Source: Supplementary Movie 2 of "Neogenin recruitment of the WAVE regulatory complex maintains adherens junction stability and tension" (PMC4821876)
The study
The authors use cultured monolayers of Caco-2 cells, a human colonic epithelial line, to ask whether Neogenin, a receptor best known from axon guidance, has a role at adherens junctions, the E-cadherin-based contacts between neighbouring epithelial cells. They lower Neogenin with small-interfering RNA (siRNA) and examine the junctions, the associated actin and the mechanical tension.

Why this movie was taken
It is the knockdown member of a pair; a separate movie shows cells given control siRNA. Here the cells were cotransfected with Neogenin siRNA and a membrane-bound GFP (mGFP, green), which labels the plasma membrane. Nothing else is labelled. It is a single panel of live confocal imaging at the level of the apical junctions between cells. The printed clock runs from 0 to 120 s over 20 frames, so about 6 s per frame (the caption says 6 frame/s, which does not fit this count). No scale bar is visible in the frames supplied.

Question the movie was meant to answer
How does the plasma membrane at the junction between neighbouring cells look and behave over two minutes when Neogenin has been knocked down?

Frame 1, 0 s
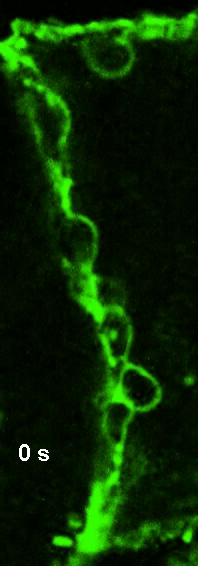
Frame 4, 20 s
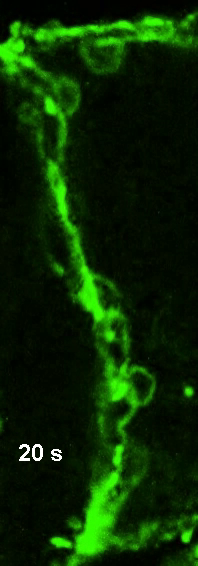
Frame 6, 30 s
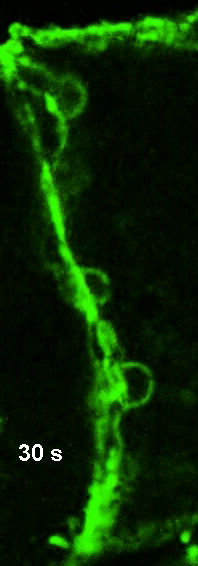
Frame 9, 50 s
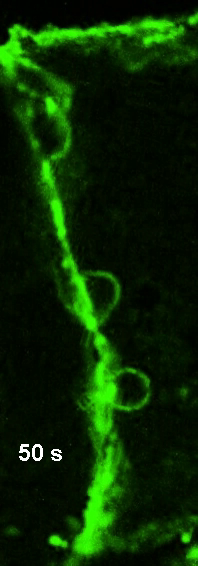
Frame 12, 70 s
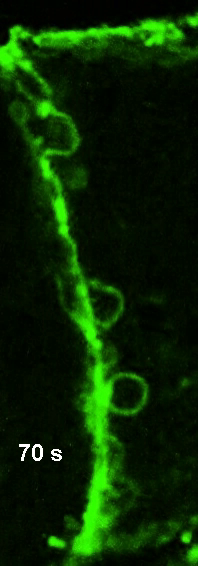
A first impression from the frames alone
One cell receives the large bulges from two different borders. Seen: nearly all large bulges on the main contact protrude into the same cell, and the large bulge on the adjoining border at 0-20 s, with the faint ring there at 100-120 s, enters that same cell. The notes recorded a bias on the contact. The second border makes the receiving cell the common factor, rather than one aggressive neighbour. Inference: that cell may have lower pressure, a softer cortex or deeper knockdown, or its own membrane may be peeling inward (an inverse bleb). Knockdown and label can be mosaic after transient transfection, so a single cell's state could set the pattern.

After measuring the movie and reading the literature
One-sided bulges may reflect which cells glow
In this one movie most large junction bulges enter one cell, but the neighbour across the second border appears unlabelled, and the paper's own two-colour image shows bulges into unlabelled neighbours with walls that lack the green signal, so the second border cannot show that this cell is special.

When Neogenin is depleted, the contact between two Caco-2 cells throws out rounded membrane bulges that come and go over tens of seconds. The first reader saw that nearly all large ones enter the right-hand cell, that a second border sends one into the same cell, and inferred that this cell is the common factor.

What would decide it cannot be run on these files: every membrane labelled in two colours, Neogenin measured per cell, z-stacks, stiffness or pressure. Cause and mechanism are untested.

The picture is partly there, in one field of 13 distinct time points. On the upper border 2 of 2 events, a large ring and a faint small one, lie in the right-hand cell. On the main contact the right side carries more signal, 1.1-fold at first and about twofold at the end, a count that includes haze. Measurements also go the other way: in frames 1-4 left walls reach as far as right ones, and at mid-contact left and right walls coexist from 40 to 80 s.

The second border cannot carry the weight put on it. The region above it reads 2-4 grey levels against 9-12 in both cells of the pair, so the neighbour appears unlabelled. The paper's Fig. 1e shows what such labelling can hide: two mGFP cells among unlabelled ones, E-cadherin in red. By eye, 3-4 loops project into unlabelled neighbours with red-only walls; 1 clear loop into a green cell has a green or yellow wall. Loops of the first kind would be invisible in a green-only movie. Some other loops in that single fixed image have mixed colours, so this is a demonstration that bulges can be missed, not a rate.

Those loops suggest that the wall belongs to the cell it enters, as when two membranes come apart. This agrees with the authors' wording for fixed cells and with the first reader's inverse-bleb alternative, but a neighbour's bleb or an overlapping bleb is not excluded.

The main-contact bias from 30 s on is seen and unexplained; tilt, unequal label and chance remain. The contact's bow falls while the bias rises, which does not favour a steady pressure difference. In three frames of the LifeAct knockdown movie loops lie on both sides. The control contact is smooth apart from small loops at its lower vertex.

The bulges are reported in the source and, in fixed Caco-2 cells, in PMC6411945, projecting into the cytoplasm. I found no report of a receiving cell, and no evidence here that there is one.

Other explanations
1. Right-hand cell softer, at lower pressure or more depleted (about 15%). For: main-contact bias in frames 6-20, contact bowed into it. Against: no amplitude bias in frames 1-4, left bulges coexist, bow falls while the bias rises. Second border uninformative. Untested directly.
2. Tilted contact or focal plane (about 25% as a contributor to the main-contact bias). For: haze on the right, left walls dimmer, left walls broad in frame 4 (8.5 px). Against: in frames 6-14 left walls are not broader (4.4-5.4 px against 6.2-7.3 px). No z-stack.
3. A neighbour's cytoplasmic bleb pushing in with both membranes (about 30%). For: rapid extrusion and collapse; mixed-colour loops in Fig. 1e. Against: the red-only outward loops; upper border stays bright over the ring (peak 219-228 against 203-227 elsewhere, frames 1-4), though near saturation and with unknown optical depth.
4. Apical or basal bleb, or vacuole, of the right cell overlapping the plane (about 20%). For: closed-looking ring, interior 22-58 against 14-18 beside it. Against: rings abut the borders.
5. Unequal label of the two cells, or chance for one contact: open, could add to any of these.
6. Noise or splicing (<3%): rings persist over several distinct time points.
These overlap and need not sum to 100%.

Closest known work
Nearest: PMC4821876 (source, opened): same bulges, same field in Fig. 3a; direction not analysed.
PMC6411945 (opened, passages): Neo1 knockdown in Caco-2, blebs projecting into the cytoplasm; no direction bias in the passages read.
PMC10173786 (opened, passages): Arp2/3 inhibition in MDCK leaves frequent spaces between neighbours; similar separation, other perturbation.
PMC9944300 (opened, passages): model of inverse blebs, fluid-filled inward pouches in endothelium under a pressure gradient; similar geometry, other setting.
PMC10656516 (not opened, abstract): hydraulic microlumens at adhesions.
Left as new: only a one-contact direction bias, and no evidence that it belongs to a cell. Nine searches found no report of one.

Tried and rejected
Signal above versus below the upper border (44-329 against 1058-2538): unequal depths and a dark neighbour, not a fair test. Wall width as a test of defocus: left walls not broader in frames 6-14 but broader in frames 2, 4, 16 and 17, so inconclusive. Contact bow as a pressure read-out: depends on geometry and moves against the bias. Ring interior brightness, cytoplasm or fluid: low ring 11-38 with wall blur, cytosol 9-13, not decisive. Colour quantification of Fig. 1e: figure not available to scripts, so by eye only.

